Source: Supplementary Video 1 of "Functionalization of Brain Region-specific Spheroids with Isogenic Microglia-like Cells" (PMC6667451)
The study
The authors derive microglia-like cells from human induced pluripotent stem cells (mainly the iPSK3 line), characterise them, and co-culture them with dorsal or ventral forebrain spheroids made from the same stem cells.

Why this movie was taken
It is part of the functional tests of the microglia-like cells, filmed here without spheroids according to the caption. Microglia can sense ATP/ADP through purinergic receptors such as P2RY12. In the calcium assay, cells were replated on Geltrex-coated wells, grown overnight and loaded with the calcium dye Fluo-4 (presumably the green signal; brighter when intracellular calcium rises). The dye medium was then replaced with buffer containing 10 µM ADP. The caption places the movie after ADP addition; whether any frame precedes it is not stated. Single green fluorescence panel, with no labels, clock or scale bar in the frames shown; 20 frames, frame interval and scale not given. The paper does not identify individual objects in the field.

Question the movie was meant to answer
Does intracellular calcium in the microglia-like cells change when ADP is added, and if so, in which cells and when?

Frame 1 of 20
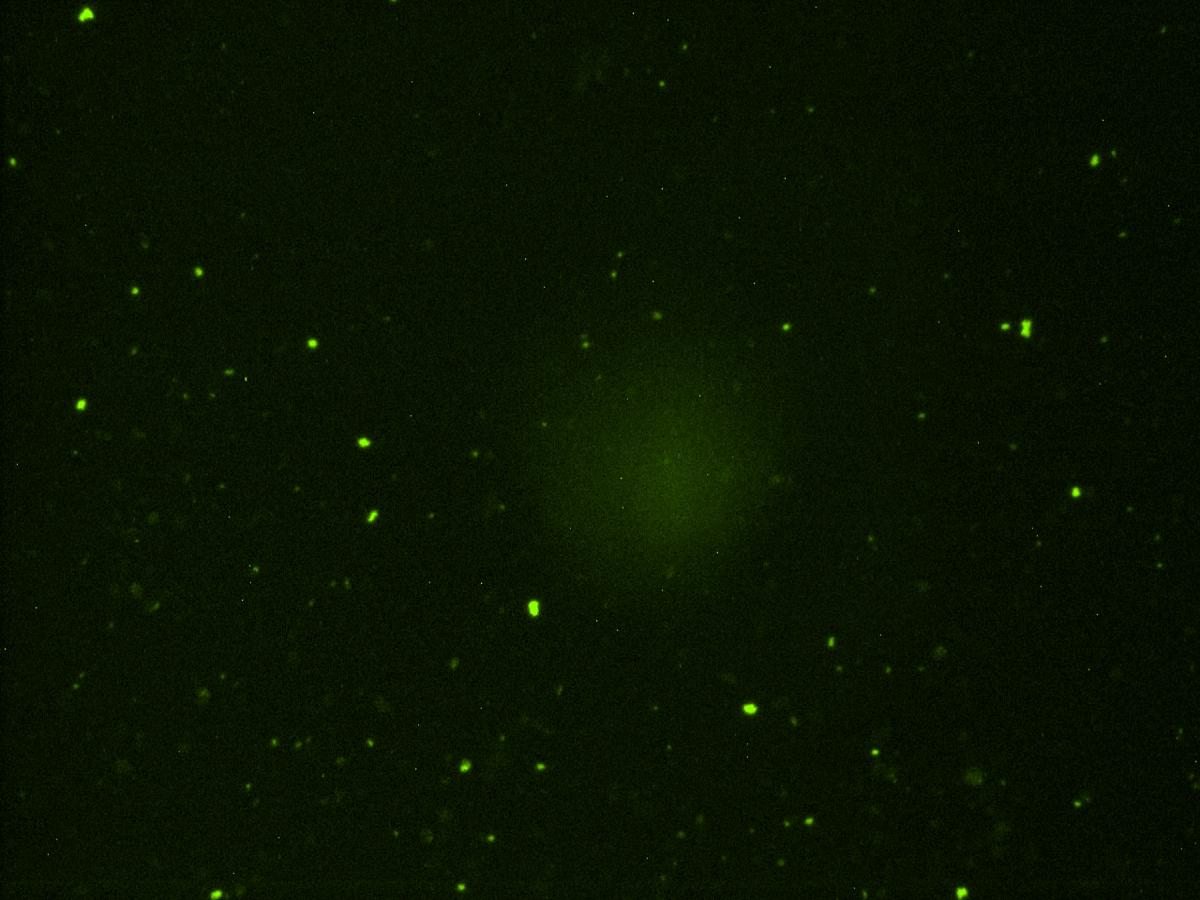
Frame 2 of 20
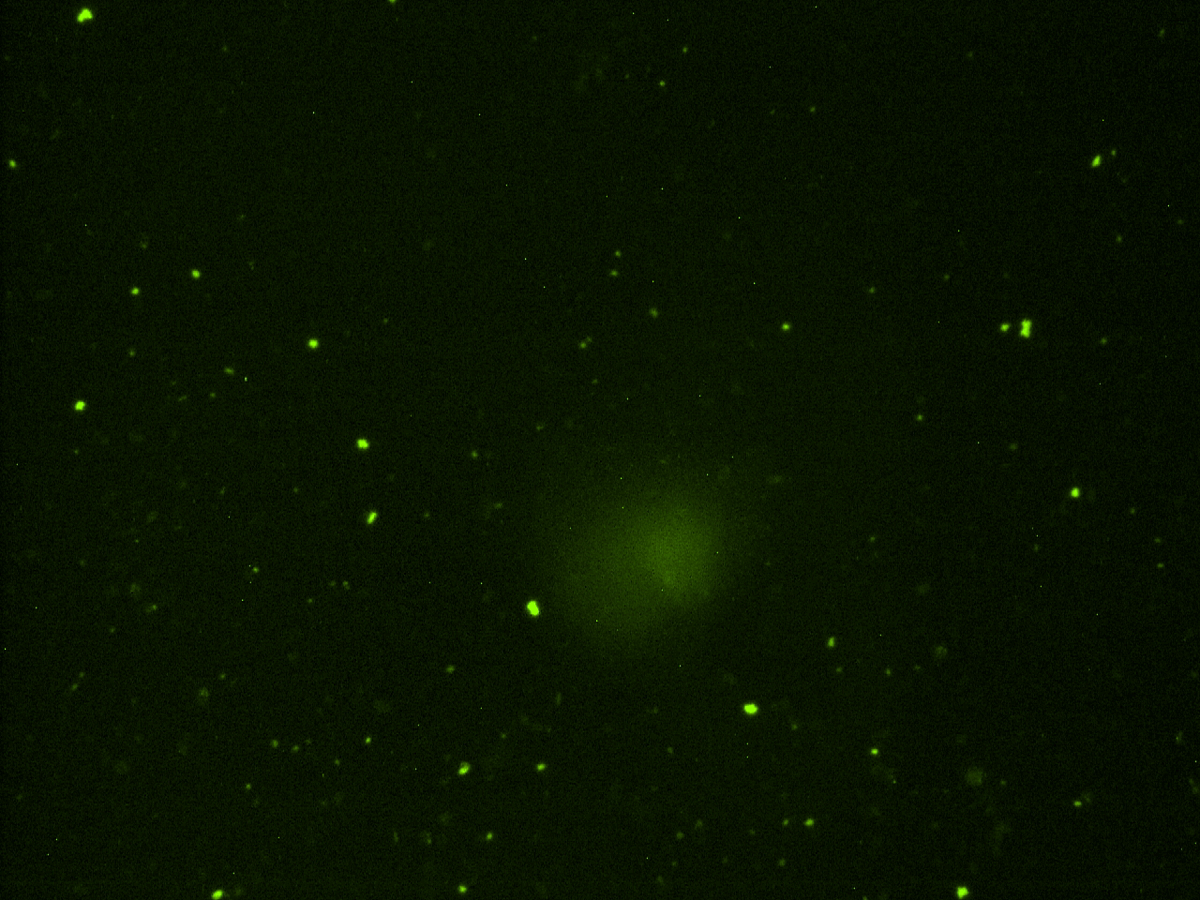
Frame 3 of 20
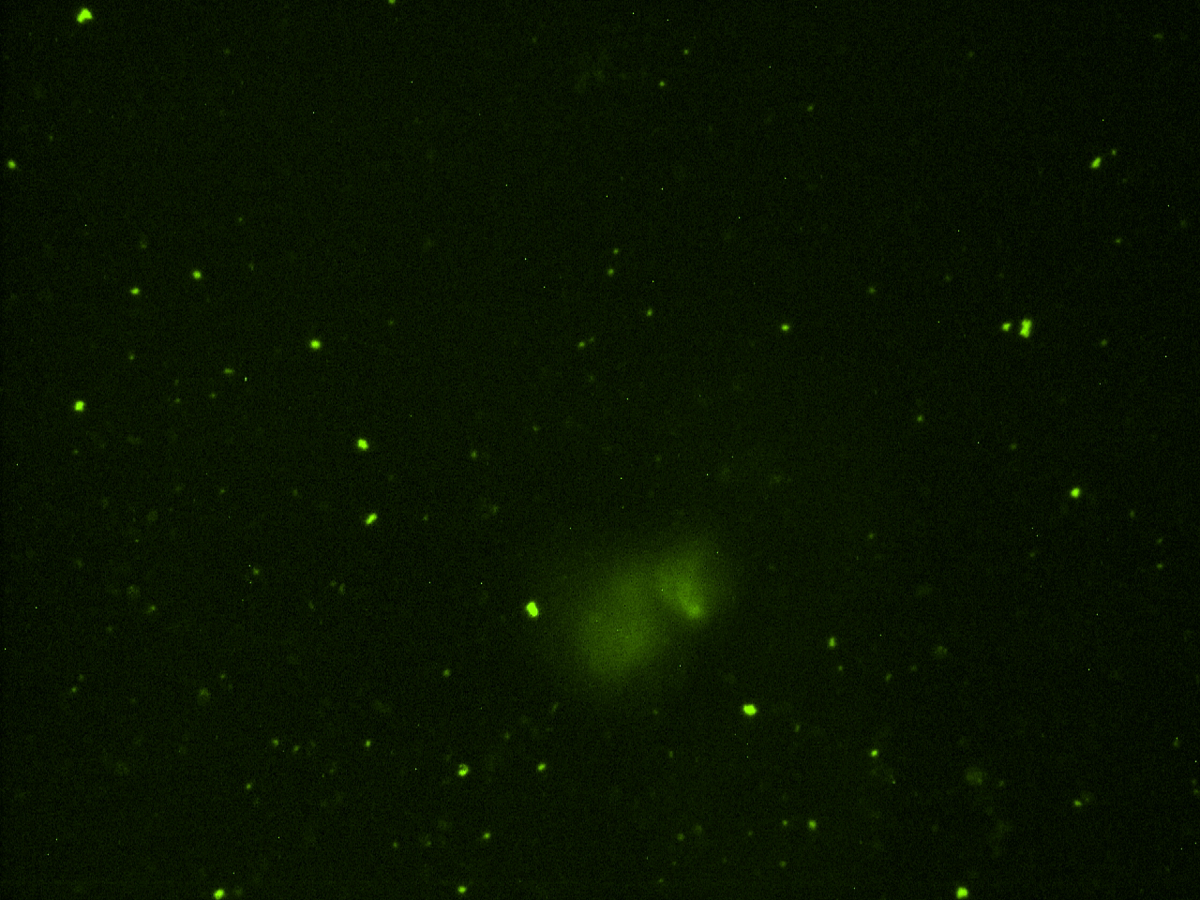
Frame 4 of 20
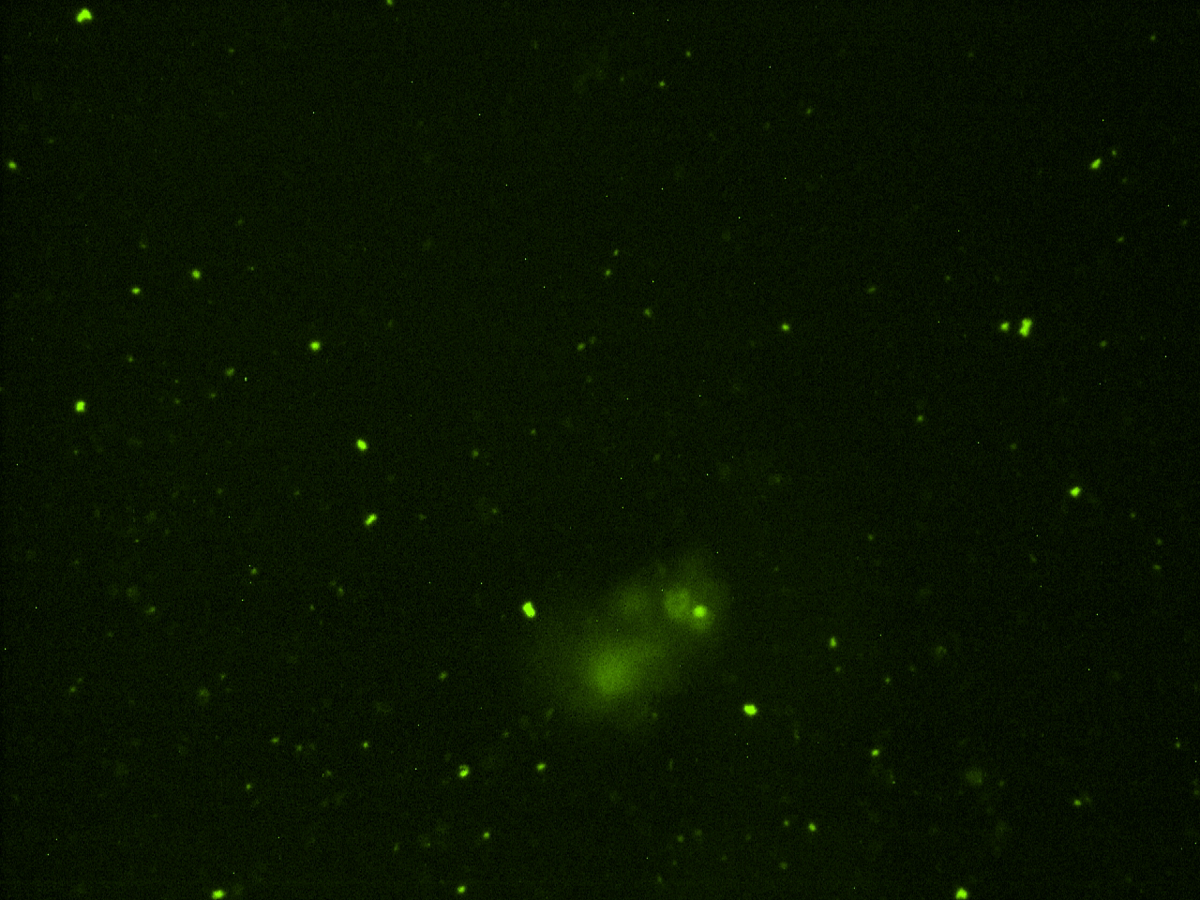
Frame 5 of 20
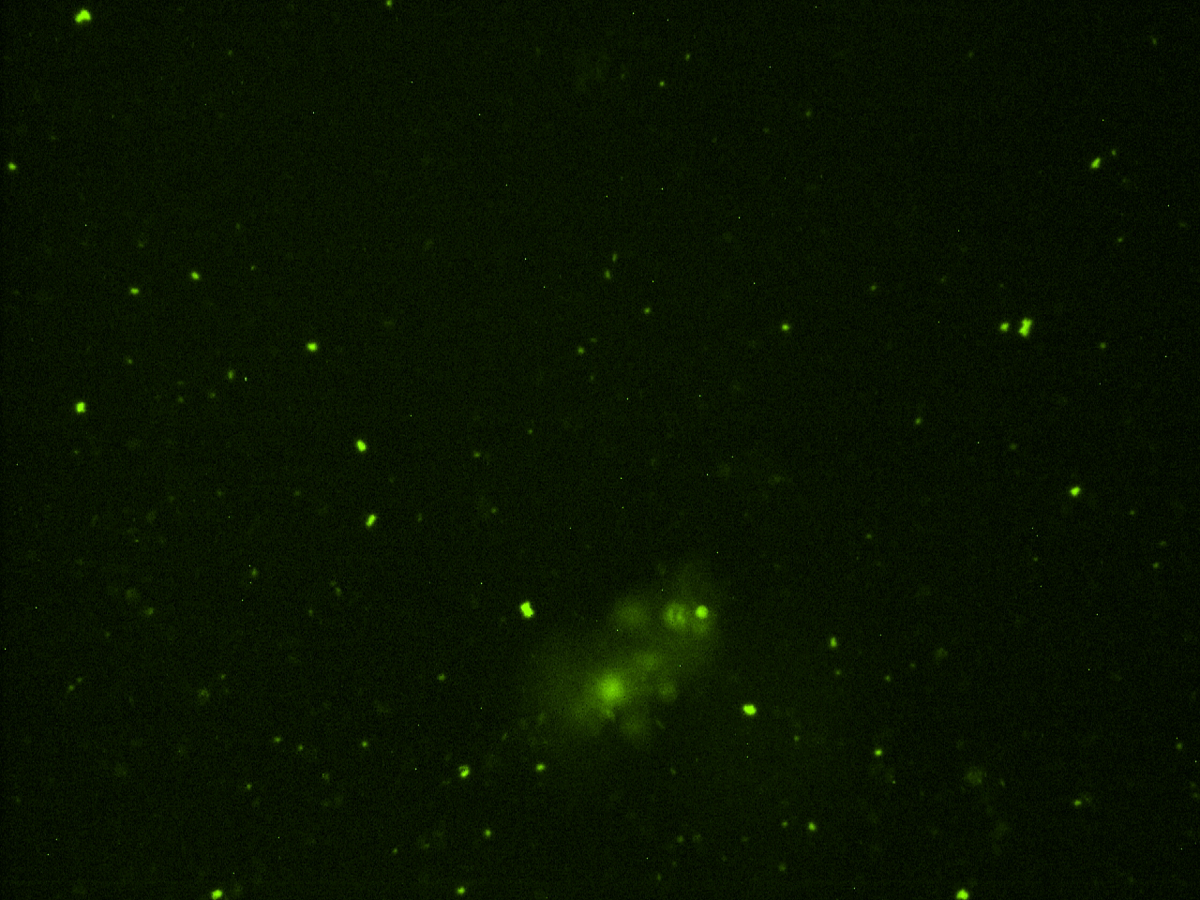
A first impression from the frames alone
A clump landing in focus could be mistaken for a calcium transient. Seen: the only large intensity change is a diffuse haze that moves, shrinks, sharpens and resolves into a compact body, a disc and a bright core, then plateaus. Inference: a region of interest fixed at the landing site would record a rise and plateau, resembling the expected ADP response, although the rise comes from arrival and focus. A real calcium rise inside the clump cannot be excluded. This matters if the published trace was taken from, or averaged over, this region.

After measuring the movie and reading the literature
A sinking cell clump mimics a calcium rise
The one large brightening in this calcium movie comes mostly from a single glowing clump drifting into focus: its total light changes far less than a fixed measuring spot suggests, and none of 34 bright in-focus specks shows a lasting rise.

What could not be tested comes first: there is no calcium-insensitive dye, no buffer-only control, no frame known to precede ADP and no second movie. The result concerns one clump in one video.

Brightening in this assay should mean calcium. Here the one large brightening is mostly something else. A broad haze in frame 1 drifts down the image, shrinks, and resolves into round bodies with a bright core by about frame 7. A measuring circle fixed at the landing place climbs 7.4-fold and plateaus, as a response would; one at the starting place loses its light. The whole object's light is 0.96-1.21 of its final value in frame 1 and 1.03-1.07 in frame 7. Blurring the final clump by decreasing amounts reproduces earlier frames, with fitted brightness falling from 1.41 to about 1; planted dimmer clumps are recovered as dimmer.

Some measurements pull the other way. The smallest aperture rises 1.22-fold to frame 5, and if the display were gamma-encoded a real rise of 1.2-1.4-fold to the plateau, or 1.65-fold to the frame-5 peak, could be hidden. That is well short of 7.4-fold, but a modest calcium change in the clump is not excluded.

Elsewhere, 34 bright specks are flat (median 0.98, range 0.79-1.11 in frames 7-10), and an artificial brightening of up to 1.5-fold reads at least 1.20 in 14 of 15. One of the 34 rises to 1.6 in frames 11-13, but the pictures show a neighbouring speck entering its aperture. These specks jitter and some drift, so they may be debris; their flatness says little about living cells. Dimmer specks were too noisy. The microscope was not refocused, since specks are sharp from the start.

Why the clump was afloat is untested. Solution exchange is plausible, and a second haze drifts past.

The first reader feared that the published trace came from this region. Methods say recordings were read on a plate reader, and the plotted curves are flat until about 300 s then step, also in spheroids without microglia. That makes it unlikely. What remains is that the video, cited beside the trace, does not by itself show a transient in anything measurable. It does not contradict the plate-reader data. Figure S8 could not be opened.

The hazard is known: PMC5541742 states that adding solution moves unattached cells in calcium imaging. Controlled ADP responses in iPSC-microglia are in PMC8906810. Only its measurement in this video is new, so interest is low.

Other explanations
1) Calcium rise inside the clump as main cause: 3%. Against: conserved light; a body already compact in frame 4 falls from 163 to 146. For: other bodies brighten (core 112 to 206; another 39 to 77), but they sharpen at the same time. A 1.2-1.65x contribution is not excluded under gamma 2.2.
2) Microscope refocusing: 1%. Against: other specks are sharp from frame 1.
3) Active migration of the clump: under 1%. It moves as one while defocused, decelerating to rest.
4) ADP response elsewhere: 0 of 34 bright specks shows a lasting rise. This is weak evidence about cells: specks jitter, some drift tens of pixels, and they may be debris; a response finished before frame 1 would be missed.

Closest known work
Nearest, PMC5541742 (opened): introducing a treatment solution moves unattached cells and neurospheres in calcium imaging and makes before/after comparison difficult; they immobilise in agarose and use fura-2. Same hazard; different cells, no analysis of this movie. Left as new: only the measurement that this clump in this video is such a case. PMC8906810 (opened): iPSC-microglia respond to ADP with a fast peak then sustained phase, using Fluo-4/Fura-red or Salsa6f; a controlled version of the expected response. PMC8322158 (opened): two-channel ratios can mitigate out-of-plane motion. PMC7318612 (search abstract only): correction of z-motion using a second channel. PMC6885849 (opened, related microglia-spheroid study): no match for the calcium terms.

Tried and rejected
Threshold segmentation of the clump gave a false drop at frames 6-7 when its mask lost about 44% of its area. A first aperture run returned nothing. Automatic tracking of the second haze locked on a speck and on the main clump in frames 1-5; only frames 6-9 are usable. Noise variance against brightness was checked for display gamma: variance is dominated by a floor and did not settle the encoding, so gamma is left open. Calling the specks 'settled' was dropped: some move by tens of pixels.

